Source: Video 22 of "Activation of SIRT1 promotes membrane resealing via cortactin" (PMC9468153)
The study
The authors use a laser to injure the plasma membrane of cultured cells and isolated mouse muscle fibres, film the response, and test what the deacetylase SIRT1 and the actin-binding protein cortactin (CTTN) do in it.

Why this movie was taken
It is the GFP-alone control in a set of three conditions; in the other two, GFP is replaced by SIRT1-GFP or by a deacetylase-defective SIRT1 mutant (H355Y-GFP). COS7 cells are co-transfected with CTTN-mCherry (red, shows cortactin) and untagged GFP (green); overlap looks yellow. One merged panel, Nikon A1 confocal, 100x objective. A 1 µm x 1 µm area is irradiated with a 405 nm laser, 15 times over about 20 s. According to the methods, images were taken every 5 s for 20 s before injury, during or just after irradiation, then every 5 s for 4 min. No clock, scale bar or injury mark is visible in the first and last frames, so the exact injury site and frame are uncertain.

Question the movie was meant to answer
Does the distribution of cortactin at the injured site change after laser injury in cells expressing GFP alone, and if so, when and where?

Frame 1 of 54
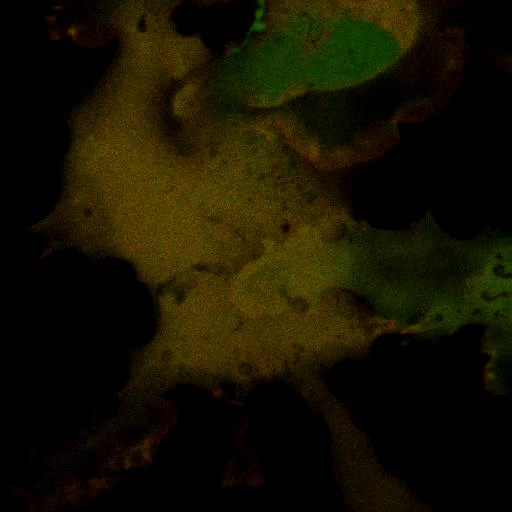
These are COS7 cells carrying cortactin-mCherry and untagged GFP. Cortactin binds actin filaments and the Arp2/3 complex and stabilises branched actin, so it normally divides between a soluble cytoplasmic pool and the active cortex, especially ruffles and lamellipodia. GFP has no known partner here and simply fills the accessible volume, serving as the control for SIRT1-GFP. A laser hole in the plasma membrane would let calcium rush in; in other cells, this triggers membrane fusion and actin remodelling that close the gap. The experiment asks whether endogenous repair machinery, without added SIRT1, draws cortactin to the wound.

By the protocol this should be before injury, and the cells look at rest. In the large central cell, both proteins spread through the cytoplasm, interrupted by small dark spots that are probably vesicles or other organelles excluding them. Cortactin stands out from GFP along thin margins, notably the curved, ruffle-like border beside the upper cell and patches along the lower edges, consistent with cortical actin. The GFP-rich oval in the upper cell is probably its nucleus, which GFP can enter while cortactin mostly stays out. The neighbour to the side carries relatively little cortactin, reflecting uneven transfection. No compact cortactin focus suggests a wound response yet.

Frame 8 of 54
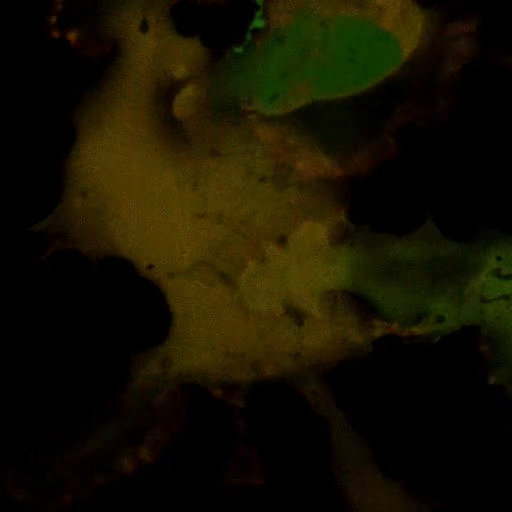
The large cell's concave free margin has drawn back abruptly, the strongest local change around the expected injury. All cells change about twice as much between frames 5 and 6 as between other neighbouring frames, so the irradiation pause probably falls there and this is about 10 s after it. The margin was still or creeping outward before; in frame 6 it lies about one-fifteenth of the upper cell's nuclear length farther in, and a small dark spot excluding both proteins appears beside it and persists. Local membrane and cortex damage could make an edge recoil like this, so this margin is the best wound candidate, although chance retraction remains possible without a laser mark. Cortactin has not gathered there: its ratio to GFP stays within about 5% of the cell interior's, as before. GFP stays in the cytoplasm without broad loss, which argues against a large unsealed rupture.

The upper cell's ruffle has meanwhile slid forward over the large cell, becoming broader and less sharply bordered, and the nuclear border behind it follows. The neighbour's far edge gains both proteins in frames 3-5, probably as it folds up, and loses them by frame 6. The scalloped patch in the centre is probably the neighbour's lamella overlapping the large cell; its lobes were already reshaping before the pause, which looks like ordinary protrusion.

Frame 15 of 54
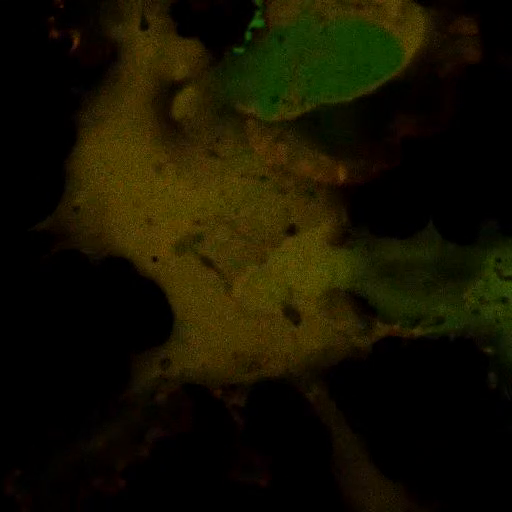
The upper cell keeps reshaping its cortactin-rich cortex: its ruffle regains a smoother curved border, and a small bright fleck appears on it by about frame 12 and remains. GFP brightens in the fleck at least as strongly as cortactin, so a fold or thicker bit of cytoplasm explains it better than selective cortactin recruitment, even though the rim as a whole is richer in cortactin than the cytoplasm. Farther along, the notch in this cell's outer margin starts to fill as the thin lamella spreads. The expected irradiation was about 45 s ago. In laser-wounded HeLa cells F-actin is already returning by about 30 s but exceeds its pre-wound level only after about 6 min [PMC6636100], so a slow response here would still be hard to see.

The large cell's retracted margin now only creeps inward, with cortactin there in the same proportion to GFP as deeper in the cell. The spot beside it shifts and is briefly accompanied by a second one, which favours mobile vesicles over laser damage. A dark spot beside the neighbour's overlapping lamella grows and darkens by frame 11, then persists; it could be a swelling vacuole, but no cortactin rings it. The cortactin patches along the large cell's lower edge, bright before the pause, have faded, so cortical actin is turning over there too.

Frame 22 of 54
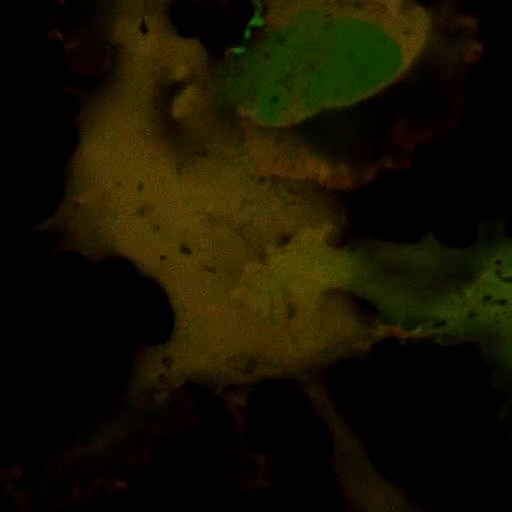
The upper cell keeps rebuilding its ruffle and spreading its thin lamella. The single fleck gives way from about frame 20 to several short flecks, and cortactin forms a more continuous, uneven-edged band. GFP brightens in the same flecks, so they are probably small folds or thickenings; the band around them is still richer in cortactin than the cytoplasm, as expected of branched actin in a ruffle. The notch in the outer margin keeps filling as that edge advances over the cell-free space. Activity spread along a moving edge fits Arp2/3 branches assembling and turning over better than a patch centred on a micrometre-sized hole. Wound-stimulated ruffling remains possible, since calcium can promote actin remodelling.

In the large cell, the slit-like gap in the cytoplasm breaks into two spots by about frame 19, one of which then fades. The dark spot beside the neighbour's lamella stretches and weakens, and another beneath that lamella elongates, then nearly disappears. This weakens my earlier idea of a vacuole swelling steadily in place; mobile or deforming organelles leaving the focal plane are likelier. Roughly 80 s after expected irradiation, no dark spot has a cortactin ring and the retracted concave margin gains none relative to GFP, so no localised repair response is identifiable.

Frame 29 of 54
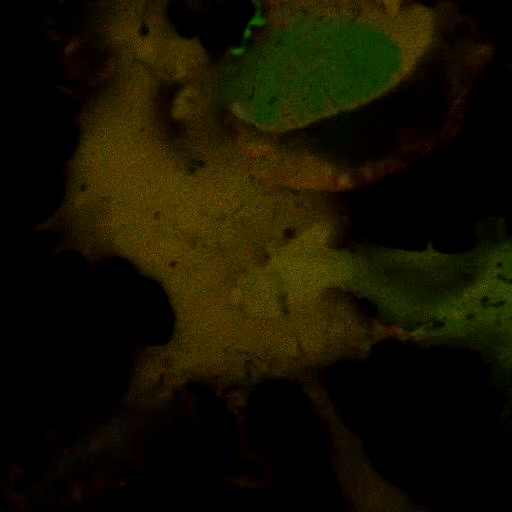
The upper cell keeps its cortactin-rich cortex active and extends it. The flecked, jagged ruffle smooths into a curved rim that continues more clearly along the cell's outer margin, which has advanced further and lost its notch. A separate cortactin patch builds at the ruffle's inner end from about frame 25. GFP rises much less there, so this patch is probably new branched actin in a spreading ruffle. A new bright fleck on the rim, by contrast, carries GFP as strongly as cortactin and is more likely a fold. A response strung along so much of the margin still does not look like repair of a micrometre-sized hole.

In the large cell, one dark spot swells around frames 23-25 and is gone by frame 27, another fades, and a new cluster appears near the upper cell. The spot beside the neighbour's lamella becomes round and dark again, so it was not lost, which supports a deforming vesicle or vacuole shifting in focus. None gathers cortactin, nor does the retracted concave margin. Roughly 115 s after expected irradiation, this GFP-alone control still shows no identifiable wound-centred accumulation.

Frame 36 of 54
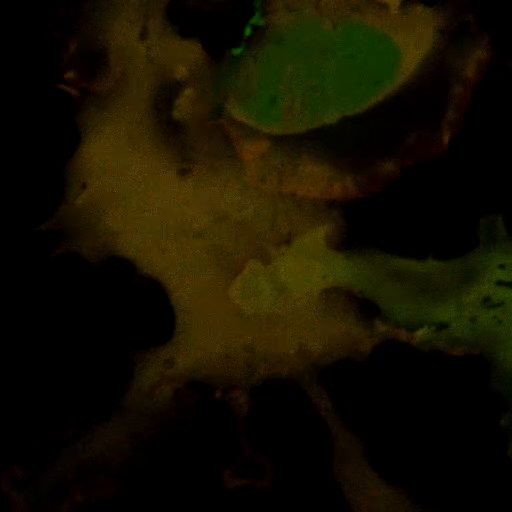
The upper cell is redistributing cortactin along its ruffling cortex rather than gathering it at one point. The bright fleck on the ruffle is gone by about frame 35, while the rim moves outward again after a near standstill. The patch at the ruffle's inner end becomes a wedge reaching toward the nucleus and stays rich in cortactin relative to GFP. Short flecks appear farther along the outer margin; these carry GFP as well, so folding or thickening contributes to them. This probably reflects Arp2/3 networks disassembling in one place and forming in another as the ruffle folds and spreads. Small streaks of both proteins also sharpen at the large cell's far upper edge, so remodelling is not confined to one site.

The neighbour's lamella regains a crisp, lobed outline, while several dark spots in the large cell fade, including the ones beside the lamella and the concave margin. Membrane movement and a slight focal shift could both contribute. Roughly 150 s after expected irradiation, no cortactin focus or ring marks an identifiable wound; the unmarked site still prevents ruling out a weak response.

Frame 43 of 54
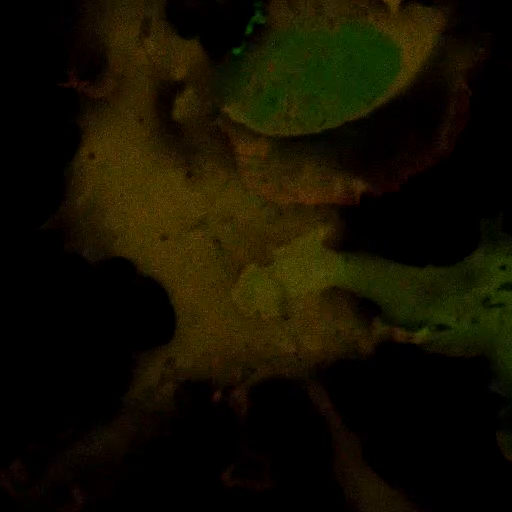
The upper cell is still pushing out its ruffle, and cortactin moves with the advancing edge. The rim beside the large cell shifts slightly outward, and by about frame 41 its outer end forms an abrupt step with a small bright fleck. Some GFP appears in that fleck too, so folded or thicker cytoplasm may contribute alongside new branched actin. Farther along, the outer margin bulges into a smoother, thinner arc as its earlier bright fleck disappears, while the inner wedge shortens into a blocky patch. One stretch thus advances as others reorganise, as expected from Arp2/3 network turnover in a ruffle.

In the large cell, a slit-like gap forms mid-cytoplasm around frames 41-42, then breaks into separate spots, repeating the earlier slit's behaviour. Recurrence favours deforming vesicles or tubular organelles over a laser lesion. None collects cortactin, so about 185 s after expected irradiation there is still no identifiable wound-centred accumulation.

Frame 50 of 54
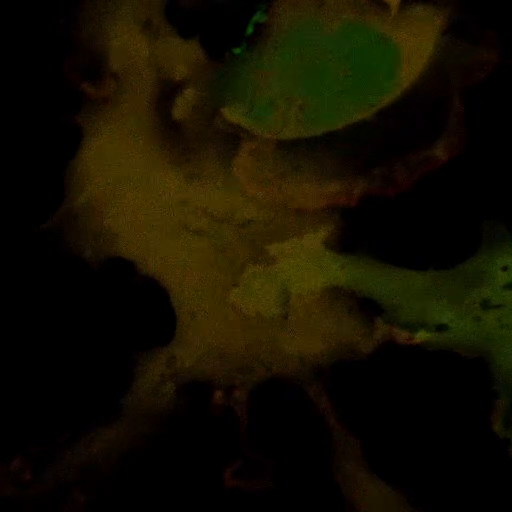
The upper cell keeps cycling cortactin through its ruffle. The blocky patch at the ruffle's inner end disperses by about frame 48, leaving a thin rounded border, while the abrupt outer step softens into a jagged cortactin band that runs on into the outer margin. That margin draws in slightly and gains a new fleck, while the rim beside the large cell edges outward. Branched actin is probably being dismantled in one stretch and rebuilt in another, with no single site favoured.

In the large cell, several round dark spots fade while slit-like gaps multiply between the ruffle and the neighbour's lamella, persisting from about frame 47. They exclude both proteins, so they are probably elongated organelles or membrane folds, perhaps shaped by the overlapping cells. They outlast the earlier slits, but cortactin does not line them. About 220 s after expected irradiation, this control still shows no identifiable wound-centred accumulation, though a weak response at the unmarked site could be missed.

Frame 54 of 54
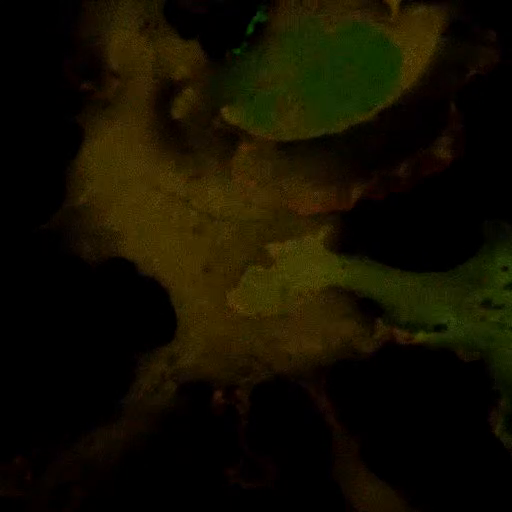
The upper cell ends the recording still remodelling its ruffle. Cortactin forms a more scalloped band along the edge facing the large cell, which has edged outward at one end. The outer margin becomes patchy: its corner keeps a bright fleck containing both proteins, while the stretch above it draws in and opens a small cleft. This fits protrusion in one stretch and withdrawal in another of the same cortex. The neighbour's lamella also fills out into a smoother lobe, with a faint cortactin-rich rim at its tip by the last frame, probably fresh branched actin at a spreading edge.

In the large cell, the slits bend and branch around frame 52, then give way to one thin line and a few round spots; the slit beside the lamella shrinks to a spot and vanishes. Such rapid reshaping suits mobile organelles or membrane folds better than a fixed lesion.

By about 240 s after expected irradiation, cortactin has changed mainly along active margins. At the large cell's retracted concave margin, the best wound candidate, it ends in the same proportion to GFP as in the interior, so no wound-centred build-up is identifiable under GFP alone. With the wound unmarked, this cannot exclude a weak or out-of-focus response, nor by itself show what SIRT1 adds.

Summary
COS7 cells maintain cortactin in a soluble cytoplasmic pool and at active cortex, where it binds and stabilises Arp2/3-branched actin. Untagged GFP reports accessible volume. By protocol timing, the cells are uninjured in frames 1-5 and irradiated in a pause before frame 6. Across that pause the large cell's concave free margin draws back abruptly, by about one-fifteenth of the upper cell's nuclear length, and a small dark spot appears beside it; afterwards the margin only creeps inward, by about half as much again in 4 min. This is the best wound candidate, but nothing marks the laser. The upper cell already has a cortactin-rich ruffle before injury. That ruffle forms flecks by frame 15 (about 45 s after expected irradiation), a smoother rim by frame 29 (115 s), a stepped edge by frame 43 (185 s) and a scalloped band by frame 54 (240 s). It advances over the large cell overall, nearly pausing around frames 19-29, while its thin lamella also fills an outer notch and spreads over cell-free space. Branched actin is probably built and dismantled along its length. Most bright flecks carry GFP too and are probably folds; the rim and the inner patch are richer in cortactin relative to GFP. The neighbour's lamella also reshapes over the large cell and ends as a smoother lobe. Dark compartments excluding both proteins move, stretch and vanish without gathering cortactin. Cytoplasmic GFP and cortactin in the large cell both dim gradually, by about a quarter and a fifth, which could be bleaching; no cell shows gross leakage.

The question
The movie answers this only partly. Under GFP alone, no cell forms an identifiable cortactin focus or ring at a candidate wound before, during or after expected irradiation. At the margin that recoils by frame 6, cortactin stays within about 5% of its proportion to GFP in the cell interior through frame 54. Cortactin does change, but along the upper cell's margin, where it was already enriched in frame 1. Frames 15, 29, 43 and 54 show this changing ruffle, while the large cell's interior gains no compact cortactin patch. This suggests that any recruitment here was weak or absent, but the injury site is unmarked, successful wounding is not confirmed and one focal plane could miss it. The recording may also be short: in HeLa cells with larger laser wounds, F-actin exceeds its pre-wound level only after about 6 min [PMC6636100]. If the laser struck the ruffle, normal ruffling could hide a response. One control cannot show what SIRT1 adds.

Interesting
1. The upper cell's nuclear border and perinuclear cytoplasm advance with its ruffle through the whole movie, about three-fifths of the way by frame 29 and slightly more slowly after. The cell body may be following a leading edge. I am confident of the shift, not of its cause; it began before expected irradiation, and uninjured controls and Arp2/3 or myosin inhibition would test this.

2. The large cell's concave margin retracts just at the irradiation pause, then almost stops. It could be a wounded edge recoiling or a chance release of adhesion. I am confident of the jump and its timing, not of its cause; a membrane-impermeant dye and a recorded laser position would decide.

3. The neighbour's lamella apparently overlaps the large cell and keeps reshaping, and the upper ruffle also moves over that cell. Contact may not fully stop protrusion in COS7 cells. Confidence is moderate: the patch has a cortactin-to-GFP ratio between those of the two cells, but a single plane cannot establish overlap; z-stacks with distinct membrane labels would.

4. Dark compartments in the large cell switch between spots and branching slits, notably around frames 41-52. They could be tubular organelles, vacuoles or membrane folds pressed in by overlapping cells. The shape changes are clear, but their identity is uncertain. Mitochondrial, lysosomal and membrane dyes would separate these, and extracellular dextran would enter open folds.

